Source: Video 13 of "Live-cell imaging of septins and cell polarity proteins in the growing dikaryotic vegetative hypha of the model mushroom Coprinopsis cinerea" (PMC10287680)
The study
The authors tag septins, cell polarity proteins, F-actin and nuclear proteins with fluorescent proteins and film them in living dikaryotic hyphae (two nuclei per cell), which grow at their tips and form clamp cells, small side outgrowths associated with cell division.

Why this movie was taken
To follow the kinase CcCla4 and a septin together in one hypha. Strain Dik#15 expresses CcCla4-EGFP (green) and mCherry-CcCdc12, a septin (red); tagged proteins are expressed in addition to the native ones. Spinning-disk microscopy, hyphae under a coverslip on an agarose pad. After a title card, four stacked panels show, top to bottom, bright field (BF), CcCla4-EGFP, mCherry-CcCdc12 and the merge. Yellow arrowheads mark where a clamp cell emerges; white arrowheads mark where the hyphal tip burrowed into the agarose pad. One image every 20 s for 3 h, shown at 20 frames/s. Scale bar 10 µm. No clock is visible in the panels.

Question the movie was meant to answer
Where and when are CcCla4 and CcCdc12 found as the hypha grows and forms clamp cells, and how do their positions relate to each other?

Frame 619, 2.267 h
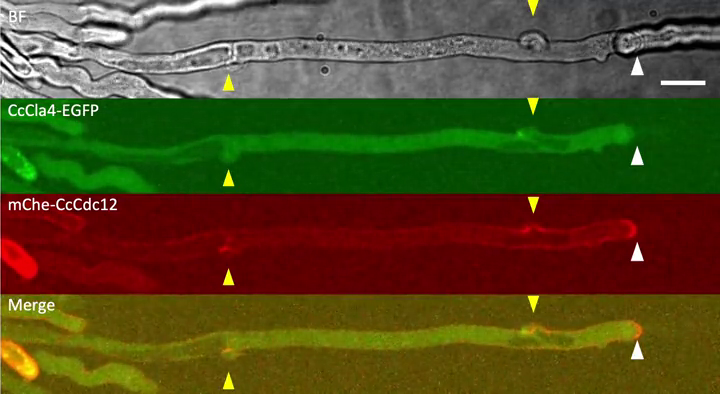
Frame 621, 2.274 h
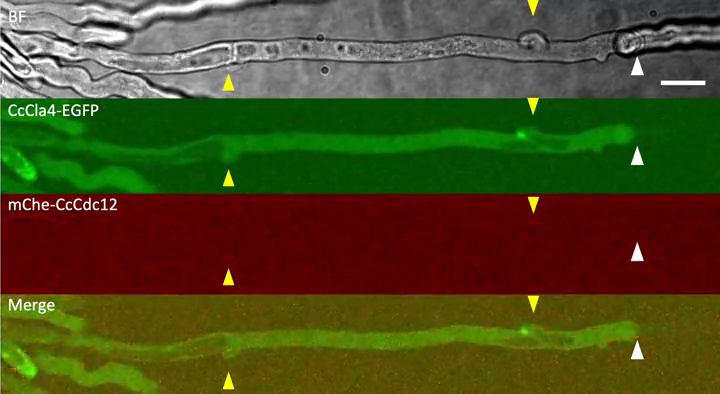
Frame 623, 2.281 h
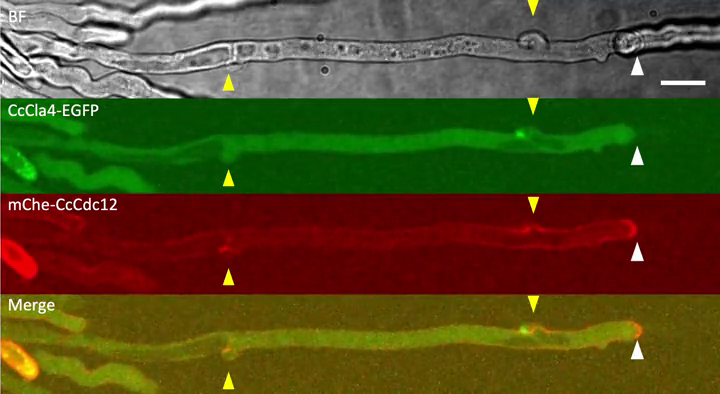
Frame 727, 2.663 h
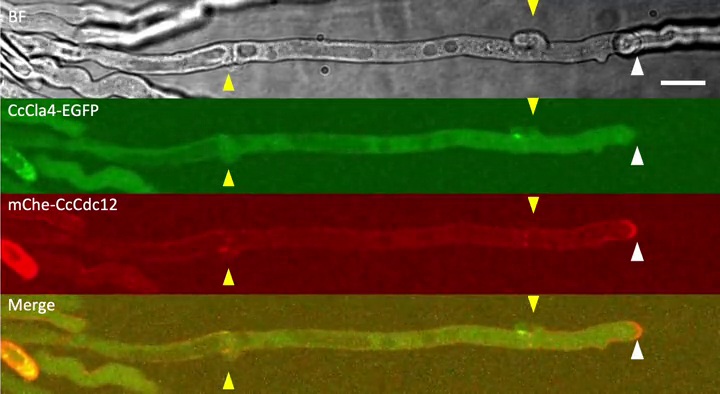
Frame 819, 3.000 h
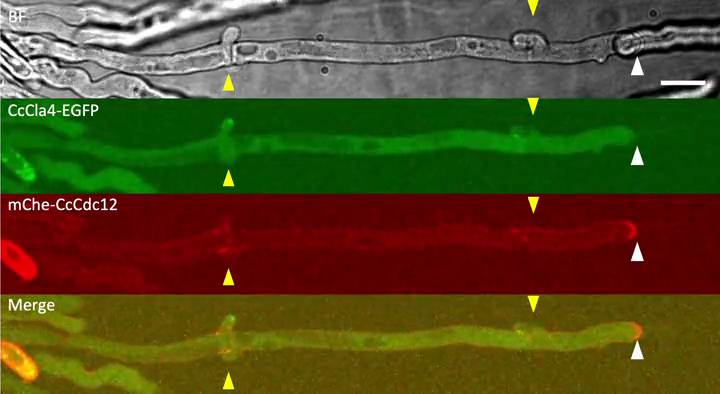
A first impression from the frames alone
A new branch is primed by CcCla4 at the old septum, opposite the clamp, about two hours after septation. Seen: a flat CcCla4 focus appears by about 2.70 h on a flank with no outgrowth. A bud rises from about 2.83 h with CcCla4 at its apex, and CcCdc12 strengthens around its base and side without capping it. The bud opens on the subapical side of the septum. This event is outside the stated aim and has no arrowhead. Known: fungal septins can form collars at emerging branches. Inference: the septum or clamp junction may keep a polarity cue, or the branch may use the only cytoplasm not displaced by vacuoles. The position across the cell from the lingering septin focus suggests the flank is not chosen at random, but this is one event.

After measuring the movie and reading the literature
Branch buds beside an old fungal cross-wall
About two hours after a cross-wall forms, one side branch grows just behind it with the kinase Cla4 at its tip and septin at its base, as the authors report; neither the side nor the delay is the same in two other hyphae.

What could not be tested comes first. Nothing here tests cause: CcCla4 was not removed, and only one branch carries the CcCla4 tag together with a bright-field view. The claims of a fixed side and a fixed delay were tested and failed.

A mushroom hypha divides by putting up a cross-wall beside a small clamp, and the cell left behind can later grow a side branch. The first reader saw such a branch near the end of this movie, and it is real. On the flank facing away from the clamp, CcCla4 is steady for over an hour (55.4 +/- 2.6), jumps at frame 721, is sustained from frame 737 (2.69 h) and roughly doubles by frame 751. Of 25 windows along the cell, only the two adjacent ones containing this bud show a sustained rise. The wall is still flat; a bump is visible at frames 771-775, about 8-11 min later. The spot rides out on the apex, while CcCdc12 is strongest near the old wall line at frames 811-819. Whether septin truly comes second is unclear, because its average level on the flank begins to creep up with CcCla4. The bud belongs to the cell behind the septum, about 2 µm from it, some two hours after septation.

Movie 7 is the same hypha. Two other hyphae also branch just behind a clamp septum. In Movie 2 the branch is opposite the clamp, about 8 µm back; in Movie 9 it is on the clamp side, about 6 µm back. So the opposite flank holds in 2 of 3, and a two-hour delay in 1 of 3. Movies 12 and 14 show no branch in sampled frames, but are short. All three branches lie near a septum, yet the fields are centred on clamps, so this is no measured preference. In this hypha, CcCla4 signal refills the vacuolated rear cell around the time the focus appears (17 to 31), which keeps a cytoplasm-supply explanation open for the timing.

The source paper reports the event: branching behind the clamp connection, Movie 13 cited, CcCla4 at the branch tip and septins at the curved base. Figures 2, 4, 5 and 6 do not show it. Branches beside septa and septins at branch bases are known in other fungi.

Verdict: an ordinary branch that the authors describe. What is unreported is one lead time, similar in kind to the clamp, where a CcCla4 spot precedes protrusion. Site selection by CcCla4 or by the septum is inference.

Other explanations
1. Flank set opposite the clamp by a polarity cue. For: 2 of 3 hyphae (13, 2). Against: Movie 9, same flank, about 6 µm behind the septum. Refuted as a rule; a bias cannot be tested with n = 3. About 5%.
2. A fixed delay of about 2 h after septation. Against: 2 of 3. Movie 2 buds near frame 401, about 10 min after the septal septin has narrowed to a dot (frame 351); Movie 9 buds at frame 655, within roughly half an hour of the visible septum. Under 5%.
3. Vacuole displacement and cytoplasm refilling set where or when this branch forms. For: a large vacuole fills the cell behind the septum (frames 361-561), and green there rises from 17 (491-520) to 25.6 (701-730) and 31 (731-760), close to CcCla4 onset. Against: refilling is gradual and partial (front cell 41-46), and no large vacuole was obvious before branching in Movies 2 and 9. Could contribute to the timing here: about 25%, timing match only.
4. Crossing hypha, drift, focus or gain artefact. Against: flat wall then continuous outgrowth, rise only at this site, Movie 7 view of the same event (not independent). Under 2%.
5. Late subapical peg or clamp fusion. Against: the peg formed earlier on the clamp flank. Under 3%.

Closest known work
Nearest: PMC10287680 (source, opened). Same event in the same movie, CcCla4 at branch tip, septins at base, branch behind clamp. Left as new: only the single-branch lead time, the flank and the delay; the last two do not repeat.
PMC10881174 (opened, passages): Magnaporthe oryzae; says lateral branches in some fungi emerge adjacent to existing septa, and that Tea1 persists at septa and likely regulates branch emergence. Same idea of a septal cue; no clamp, no Cla4.
PMC3653863 (opened, passages): Neurospora septins; notes Aspergillus septin rings at emerging branches and more branching in septin mutants. Same septin-at-branch principle.
PMC2845612 (abstract only): septins ring the bases of emerging hyphal initials.
PMC7554666 (abstract only): Candida Rsr1 places Cdc42 and Cla4 at the polarised growth site.

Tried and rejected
Brightness or focus artefact: rejected. Movie 7 as an independent repeat: rejected, same field and bud. Opposite-flank rule and fixed 2 h delay: rejected. Claim that septin gathers strictly after the bump: withdrawn, mean red rises with CcCla4. Vacuole rival: my first estimate was raised from 15% to 25% after measuring refilling. Second CcCla4 event sought in Movie 7: a spot appears at the rear end of a neighbouring hypha by frames 391-401 and looks like a round green bud by 501; with no bright field and no visible clamp it cannot be timed or classed, and was not counted. Bright-field variance as a bump detector: uninformative, a neighbouring hypha passes above, so the bump was timed by eye. CcSpa2 at the Movie 9 branch tip: no clear focus in sampled frames, focal plane unknown. Old rear septum in Movie 9: no branch in sampled frames.

